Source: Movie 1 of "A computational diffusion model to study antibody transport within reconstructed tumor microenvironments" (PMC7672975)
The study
The authors grow spheroids of human lung cancer cells (NCI-H157) together with human dermal fibroblasts inside alginate capsules about 700 µm across, cultured for 2 weeks as a 3D model of the tumour microenvironment. They track a fluorescent antibody by light sheet microscopy and use the data to calibrate a computer model of antibody transport.

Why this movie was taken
It is the whole-capsule view of the antibody experiment. One live capsule was immersed in medium with a PE-labelled anti-CD44 antibody (13 µg/mL) and imaged with the 561 nm laser. Grey level is fluorescence in this channel; both cell types are expected to carry CD44, and the cells may have some autofluorescence. Single panel; each frame is a maximum intensity projection of a stack of 235 planes 3 µm apart, taken every 2 min for about 3 h. The printed clock is hours:minutes. No scale bar; acquired at 0.65 µm per pixel.

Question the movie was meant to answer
Where and when does antibody fluorescence appear in the capsule after the antibody is added?

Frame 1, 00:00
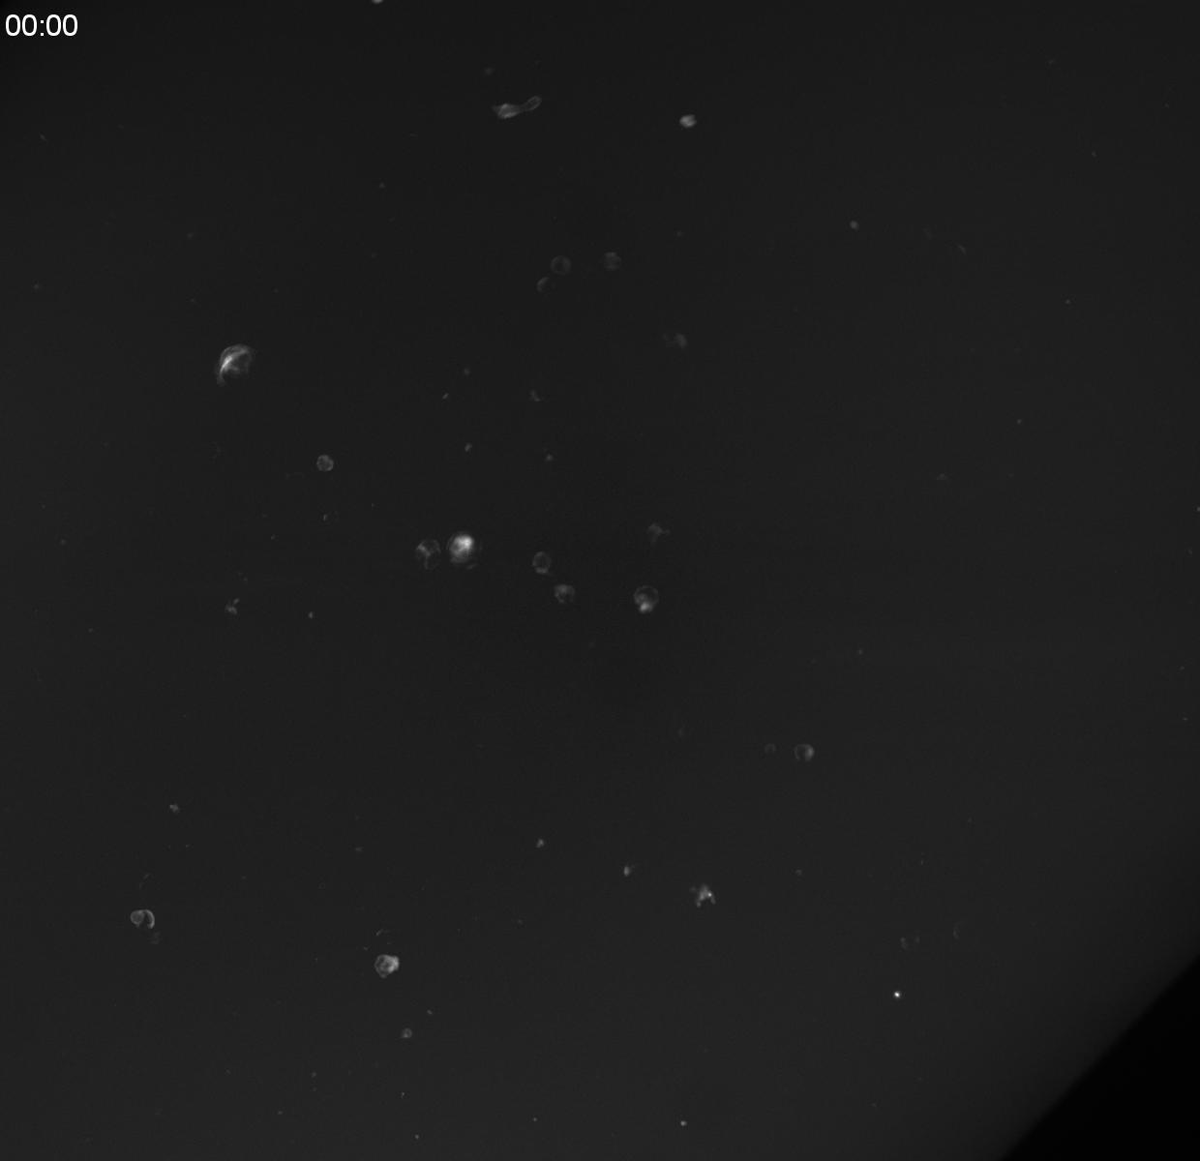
The system is a miniature lung tumour: NCI-H157 carcinoma cells and dermal fibroblasts cultured together in an alginate gel, where they can form aggregates and deposit matrix. Both should carry CD44, a transmembrane receptor for hyaluronan, so either could capture the antibody. With no blood vessels, the antibody must diffuse from the medium through the gel and then between cells. PE is a large protein (about 240 kDa), so the conjugate is much bulkier than bare IgG and probably moves slowly. Binding to CD44 should concentrate label at cell surfaces, but could also hold antibody at the outer cells and delay deeper delivery. The experiment tests how these processes set the timing and pattern of labelling.

At 00:00 the capsule is almost unlabelled: no bright capsule rim or continuous spheroid outline has appeared. Only scattered, probably single cells and small fragments stand out. Several are rings with a brighter cap or patch, which fits antibody on the surface of easily reached cells, though autofluorescence or dye taken up by dying cells could look similar. The broad haze is probably free antibody in the medium plus background. Because the projection collapses depth, neither the haze nor the cells can be placed inside or outside the gel.

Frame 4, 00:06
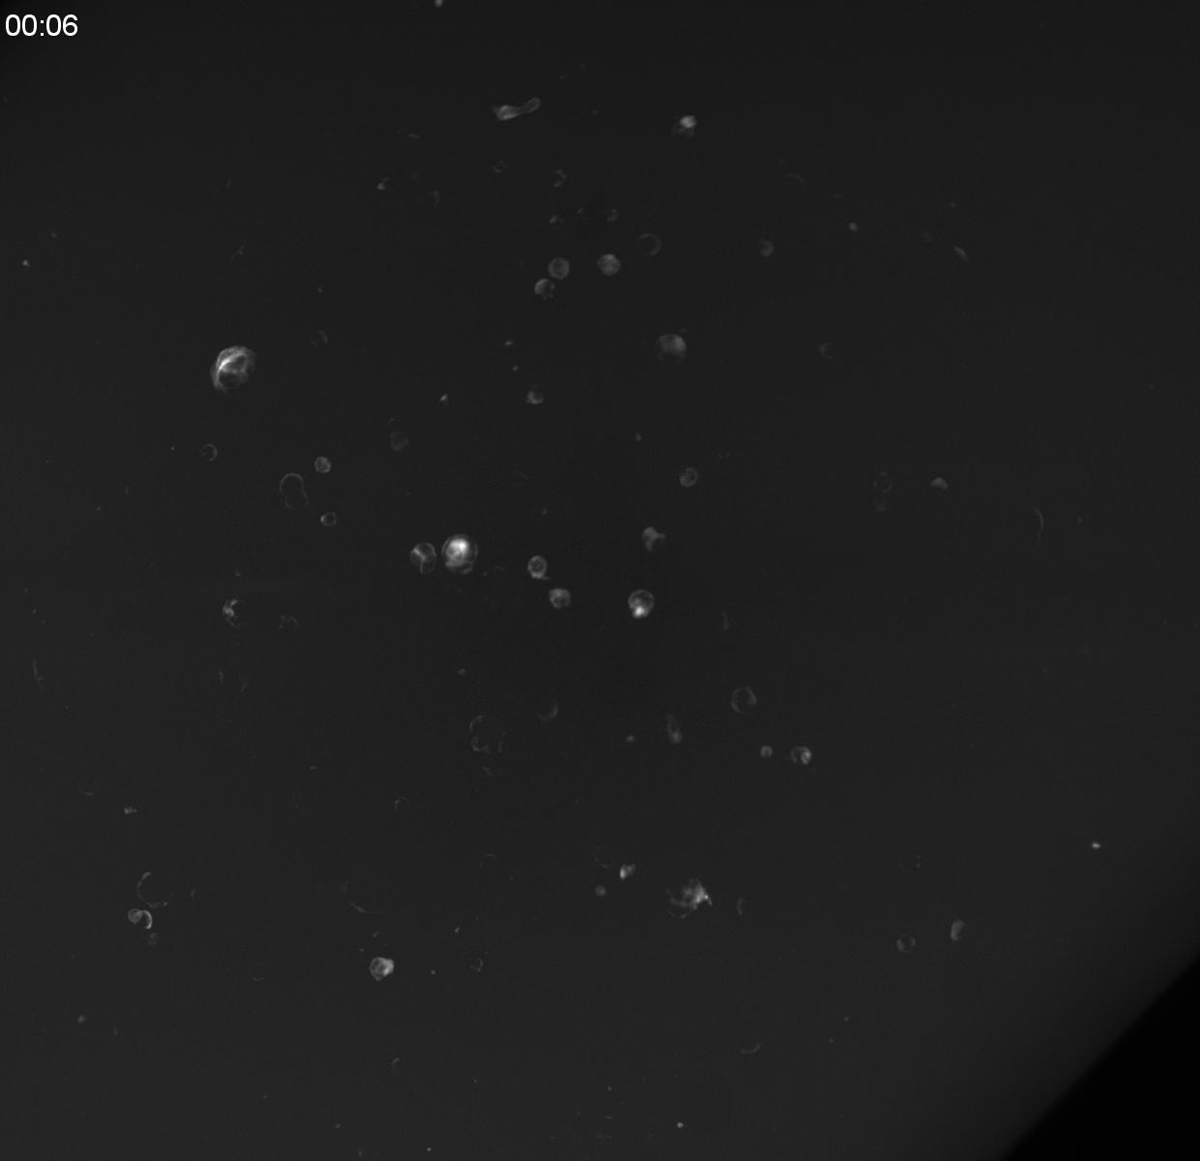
Antibody is now being captured on cells inside the culture, and it reaches more of them by the minute. Outlines that were absent or barely detectable at 00:00 strengthen in place by 00:02 to 00:04 and are clearer at 00:06, while several already labelled rings also brighten. Stable autofluorescence would not build up this way, so PE-anti-CD44 binding to surface receptor is the better reading for these new rims. Most of the bright original bodies also bind it: the central one gains about half and the large one at the upper left nearly doubles. The bright body at the lower left stays constant, so that one may be a dying or autofluorescent cell.

Much of the new label forms thin, incomplete arcs with dark interiors, some lobed as if around small cell clusters, so not every target is a single cell as I first suggested. Many arcs near the periphery appear to curve on the side away from the middle of the group. That suggests antibody arriving from the medium meets the outward membrane first, where CD44 probably holds it before it can reach the sheltered side. The interiors may be unreached, or simply lack bound antibody if these are single cells.

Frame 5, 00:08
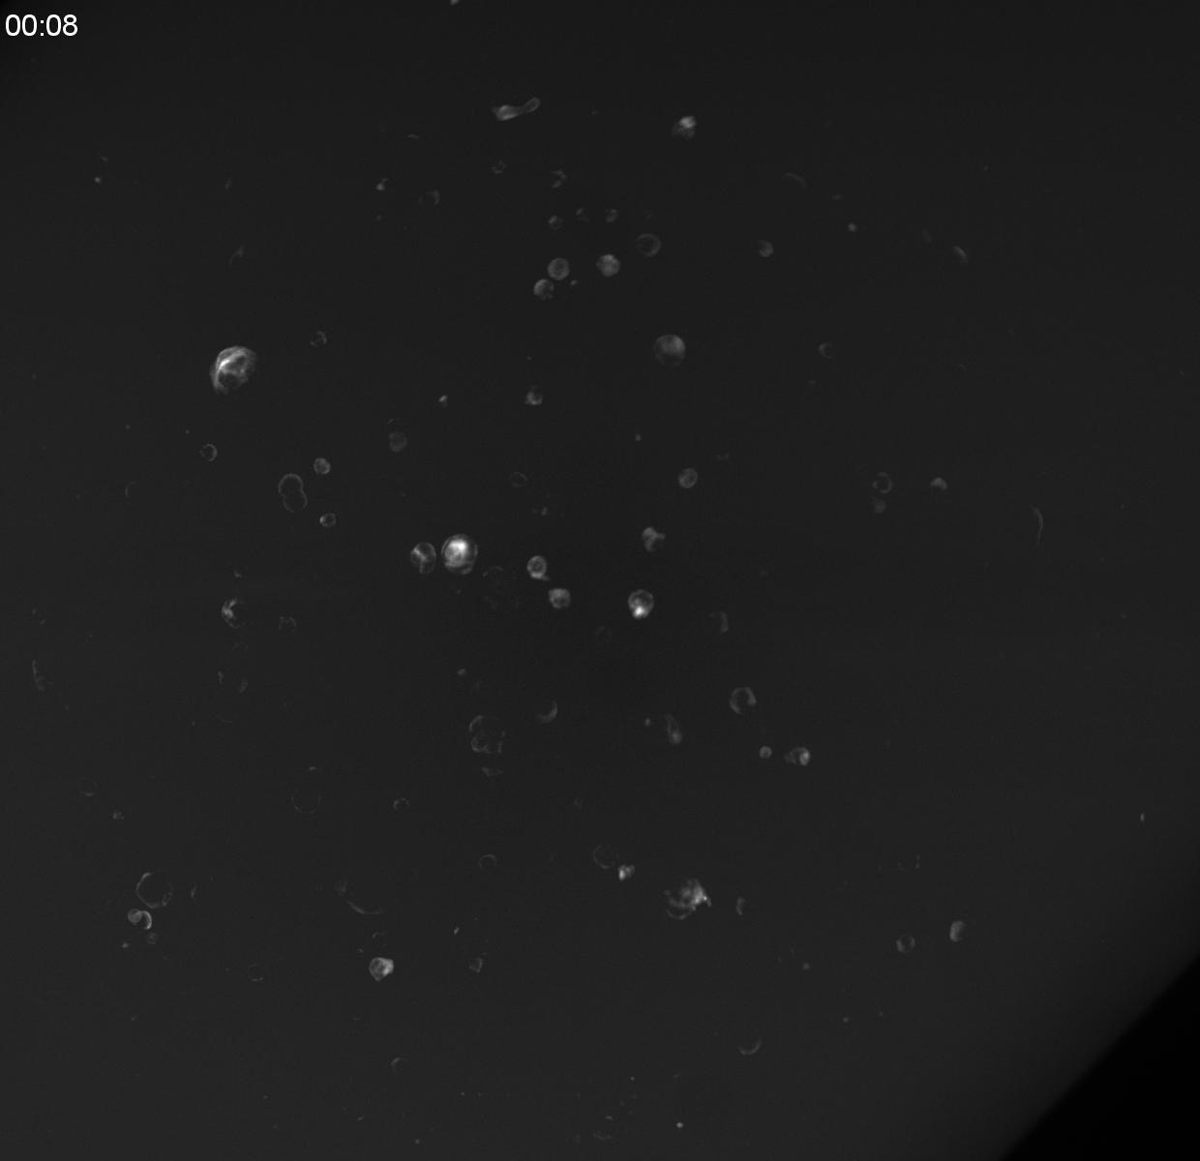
The culture is still taking up antibody, and over these two minutes the main change is that label spreads around individual targets. The two-lobed outline, patchy along its lower lobe at 00:06, now traces nearly its whole perimeter, and an arc among the lower peripheral cells has almost closed into a ring. This supports the idea that exposed membrane binds first and the sheltered side follows. For these targets the lag is only minutes, so the gel around them is probably permeable to the bulky conjugate.

No clear line of label crosses the waist between the two lobes. If they are touching cells or clusters, antibody has probably not entered the contact between them.

Very faint new rims also appear near the middle of the group, beside the brightest bodies. Antibody may be moving inward, but these could be shallow targets projected over the centre. The brightest central body and the large body at the upper left still gain about a tenth, so their surface CD44 is not yet saturated, and the central body's brightest patch is near the top of the display range and may hide more gain. The bright lower left body stays constant, as a dye-filled or autofluorescent dying cell would.

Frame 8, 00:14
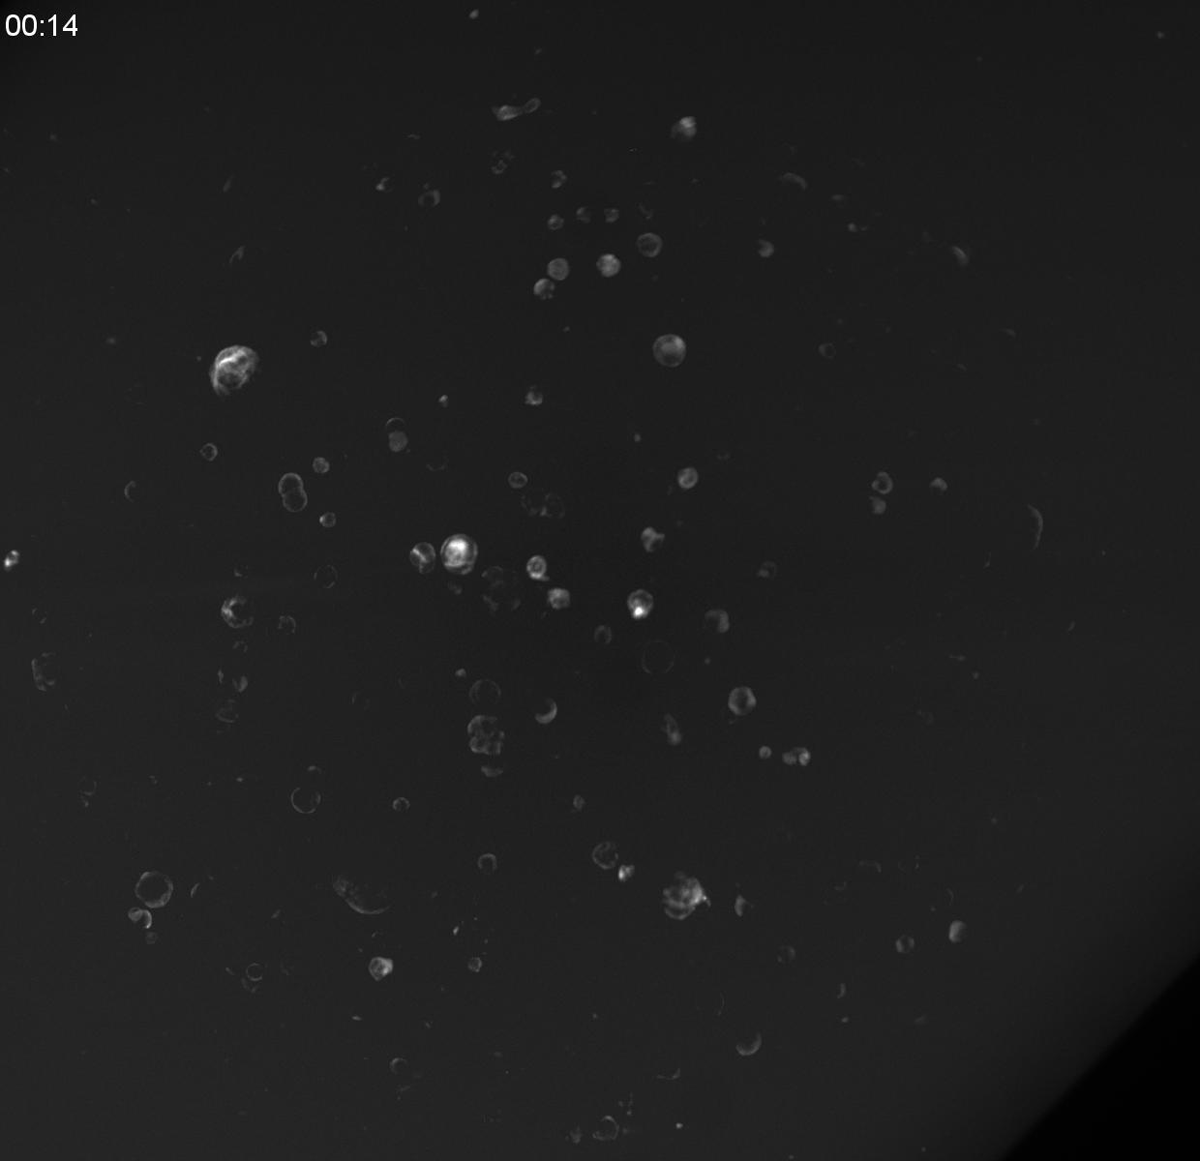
Antibody is reaching more cells and also starting to outline the cells within clusters. The lobed cluster just below the middle of the group, mostly a broken outer contour at 00:08, now shows several rounded lobes with labelled borders. A faint line also seems to cross the waist of the two-lobed pair, so antibody may be entering that contact after all, although membrane above or below the contact could project onto it.

Access differs between targets. The large arc among the lower peripheral cells is now a complete ring, but several outward-facing crescents have thickened without closing. Their exposed membrane keeps gaining antibody while the far side stays dim, probably because CD44 captures the conjugate first or neighbouring cells or matrix obstruct it.

Near the middle of the projection, faint rims strengthen or newly appear from 00:10 to 00:14, and new rims also appear near the edge. The central ones need not mean deep penetration: the companion film of a single mid-capsule plane shows label only in the outer part of the capsule at this stage. These rims therefore probably belong to shallow cells near the upper or lower face, and this projection shows no advancing front.

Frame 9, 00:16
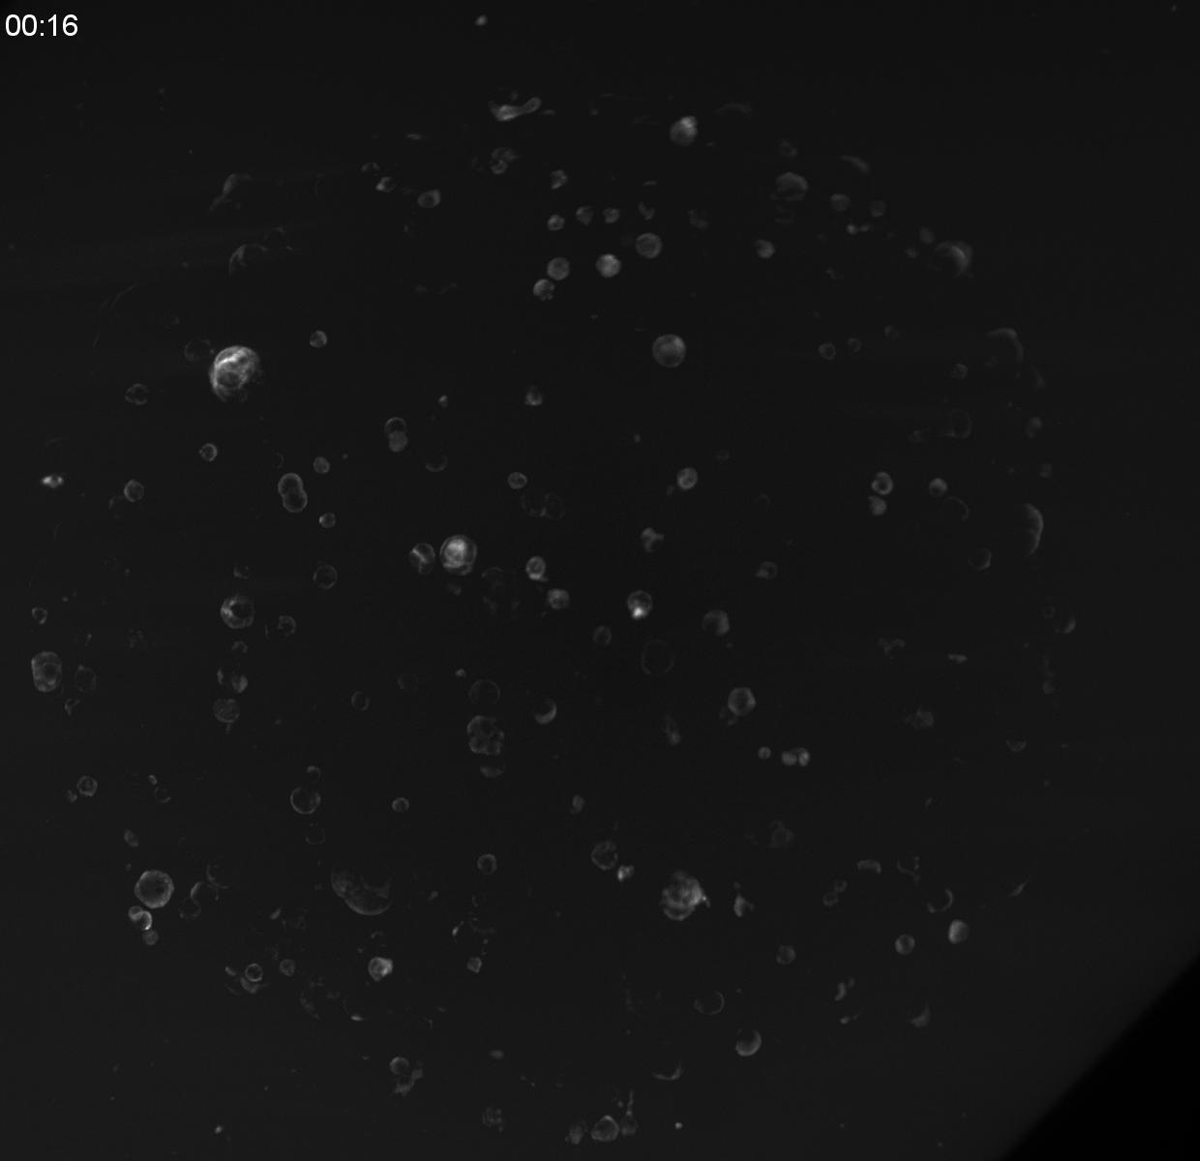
Many peripheral cells come into view in this single interval, but antibody was probably on most of them already. The haze falls by about a third across the whole field at once, inside and outside the culture, so cells fainter than the old haze now stand clear of it. The companion film of one mid-capsule plane already has labelled peripheral cells before 00:16, shows only a small extra rise at this step, and the surrounding medium there does not dim. Loss of antibody from the medium is therefore unlikely; illumination, stack or display probably changed. The brightest central body also drops by roughly 40% while other bright bodies hold, which fits such a change better than antibody release.

The unmasked cells define a roughly round population, probably filling the alginate capsule, and several along the upper right margin carry crescents that face outward. This favours delivery from the surrounding medium. In the companion plane, label is confined to about the outer 120 µm of the capsule, so the peripheral bias is real even though its sudden appearance is not.

At the left margin, a cluster that was a broken contour now has a nearly complete outline and internal borders; here too, faint label may have been unmasked rather than newly bound. Most cells hold position, as expected in gel, but the bright body near the left edge has shifted or been replaced, so it is probably loose.

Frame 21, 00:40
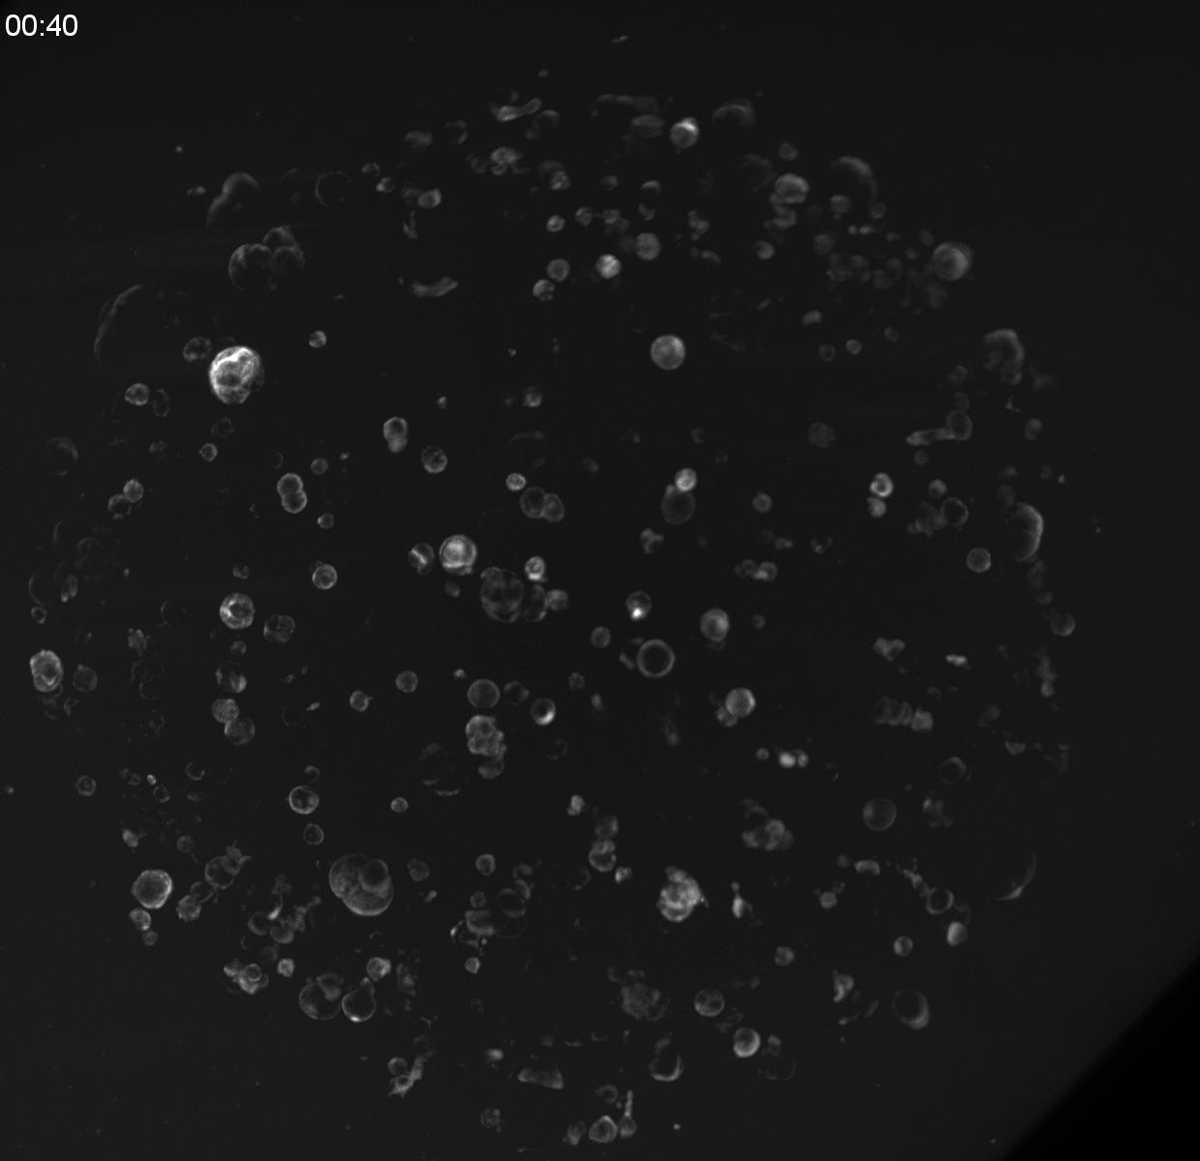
Antibody binding has spread from a few exposed targets to much of the culture, including many that were unlabelled at 00:16; the labelled area has roughly trebled. The gain is gradual while the haze stays roughly steady, so continued CD44 capture explains it better than an imaging change.

Larger clusters fill in slowly. The big one in the lower left of the culture began as a crescent on its outward side; label then extended around it over about 20 minutes, and a rounded inner contour is now distinct. Smaller targets closed within minutes, so a longer path and more receptor to fill probably slow the larger ones. Label on upper or lower surfaces could still project as internal borders.

Near the middle of the projection, a barely visible ring has become a strong, complete rim, and a large lobed cluster has emerged. Neither need be deep: in the companion single mid-capsule plane, label is still confined to about the outer 150 µm, so these targets probably lie toward the upper or lower face. Some large margin clusters remain brightest outward, so access is still uneven. A few labelled elongated shapes may be fibroblasts, though morphology alone cannot identify them.

